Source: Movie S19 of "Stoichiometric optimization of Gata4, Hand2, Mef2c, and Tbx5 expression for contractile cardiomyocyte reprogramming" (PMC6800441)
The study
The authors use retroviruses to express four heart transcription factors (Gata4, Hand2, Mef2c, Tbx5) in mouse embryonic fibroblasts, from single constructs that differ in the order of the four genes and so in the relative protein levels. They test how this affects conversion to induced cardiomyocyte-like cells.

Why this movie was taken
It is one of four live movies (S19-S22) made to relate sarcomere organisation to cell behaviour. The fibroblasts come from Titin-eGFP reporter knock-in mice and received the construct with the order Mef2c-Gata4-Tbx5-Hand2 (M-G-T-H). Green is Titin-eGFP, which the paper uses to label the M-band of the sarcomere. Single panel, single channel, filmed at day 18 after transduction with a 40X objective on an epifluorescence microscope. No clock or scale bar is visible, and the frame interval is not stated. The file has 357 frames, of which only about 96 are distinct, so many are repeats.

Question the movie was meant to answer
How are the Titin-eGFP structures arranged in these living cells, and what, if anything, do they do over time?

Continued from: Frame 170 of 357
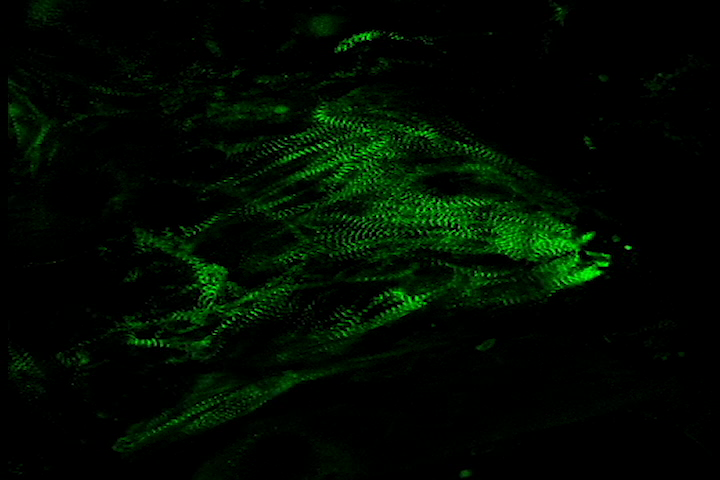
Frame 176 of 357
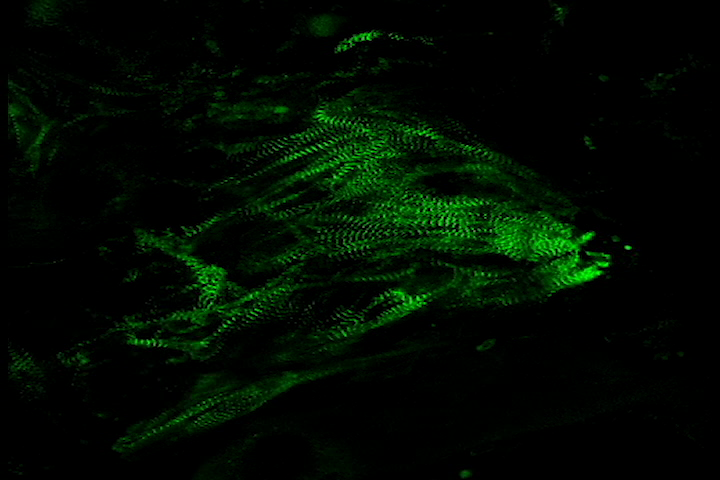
The large cell starts pulling again, mostly at its edges and dense end. The dense region near the anchorage moves inward by about a sixth to a quarter of a sarcomere, fibrils along the upper edge shift, and outer slanted fibrils move the other way, toward the anchorage. The free end of the central bundle edges toward the anchorage by about a tenth of a sarcomere, and some of the short lower fibrils shift too. Most central M-bands remain close to their resting positions.

The opposing motions draw the cell slightly inward from both ends, by much less than at frame 164. Probably myosin is engaged in several bundles without recruiting the whole central one, either early in a wider contraction or as a partial response that stops there. The dense end moves more than the middle of the bundle, so it may contain active sarcomeres and not serve only as a passive attachment. The anchorage tip holds.

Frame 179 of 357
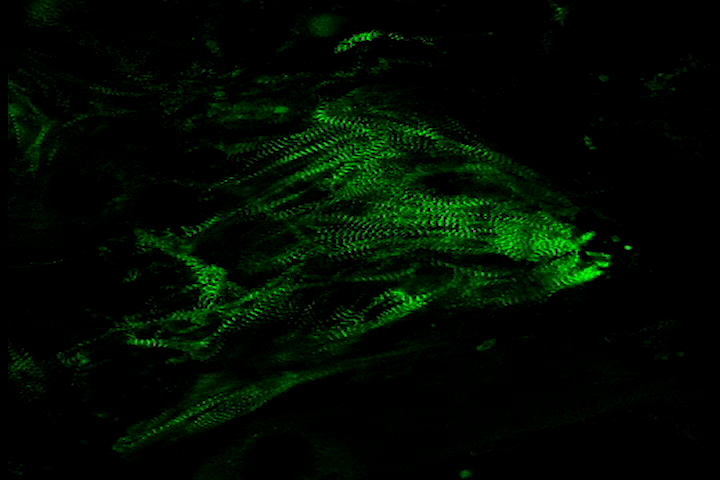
The large cell's sarcomeres do not move over these three frames, because they repeat a single camera view. The dense end, upper edge and outer slanted fibrils keep the slightly drawn-in positions of frame 176, and the thin fibril's beads are unchanged.

No biological time has therefore been seen to pass. The cell was caught with several bundles partly shortened, and this view cannot show whether that pull would have grown, held or relaxed. It is not evidence for sustained contraction.

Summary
A reprogrammed fibroblast has built many myofibrils, with Titin-eGFP marking M-bands in regular stripes. They fan across the cell along several axes and meet at a dense, bright end that is probably an anchorage. In such a system, calcium lets myosin pull on actin, and titin's elasticity helps restore the sarcomeres.

The movie holds about 30 camera views, each shown for about six frames, and repeats after frame 179. Different bundles contract at different moments. The slanted strand by the dark oval is drawn together at frames 1, 26–31, 86, 116 and 140; the upper bend is displaced at 7–20, 97, 127 and 157; the lower fibrils far from the anchorage crowd together near 31 and 134. The central bundle takes part widely only twice, at 121 and 164, when both ends move inward, it shortens by about 3%, and it returns by the next view. The cell is quietest near 67–72. M-bands always return close to their earlier places, so the apparatus is not visibly remodelled.

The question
M-bands lie in regular series along myofibrils, in register across the central bundle but at differing angles elsewhere. Other cells hold finer striations or fragments.

Over time these sarcomeres contract and relax repeatedly, but mostly bundle by bundle. The evidence is M-bands approaching from both sides, spacing about 6% shorter in part of the central bundle at 121, spacing about a quarter shorter in the lower fibrils near 31, and full return afterward. Refocusing would not move separate bundles along their own axes. Contractions usually occupy one or two views, and the interval is unknown, so neither rate nor speed can be given. Calcium and force were not measured. One cell cannot show what the M-G-T-H order contributes.

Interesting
First, neighbouring bundles work out of step, and only occasionally does a wider contraction recruit the central bundle. I am fairly sure of this and unsure of the cause, which could be patchy calcium release or weak coupling between myofibrils. Asynchronous calcium oscillations also precede the first heartbeat in mouse embryos [PMC5059139]. Fast calcium imaging with M-band tracking, and electrical pacing, would test whether one calcium rise can engage every bundle.

Second, near frame 31 some sarcomeres shorten by about a quarter while those beside them in the same fibrils stretch. This resembles the tug-of-war reported in human stem-cell-derived cardiomyocytes on stiff surfaces [PMC13574337]. I am confident of the spacing change and less sure that stiffness causes it. Softer gels, and blebbistatin to remove myosin pull, would tell.

Third, the anchorage tip barely gives, and the slimmer striated neighbour shows only faint local flicker near the limit of detection, out of step with the large cell. The tip may be a strong adhesion, and the neighbour may be uncoupled or weak. Vinculin, N-cadherin and connexin-43 staining, with traction microscopy, would separate these.

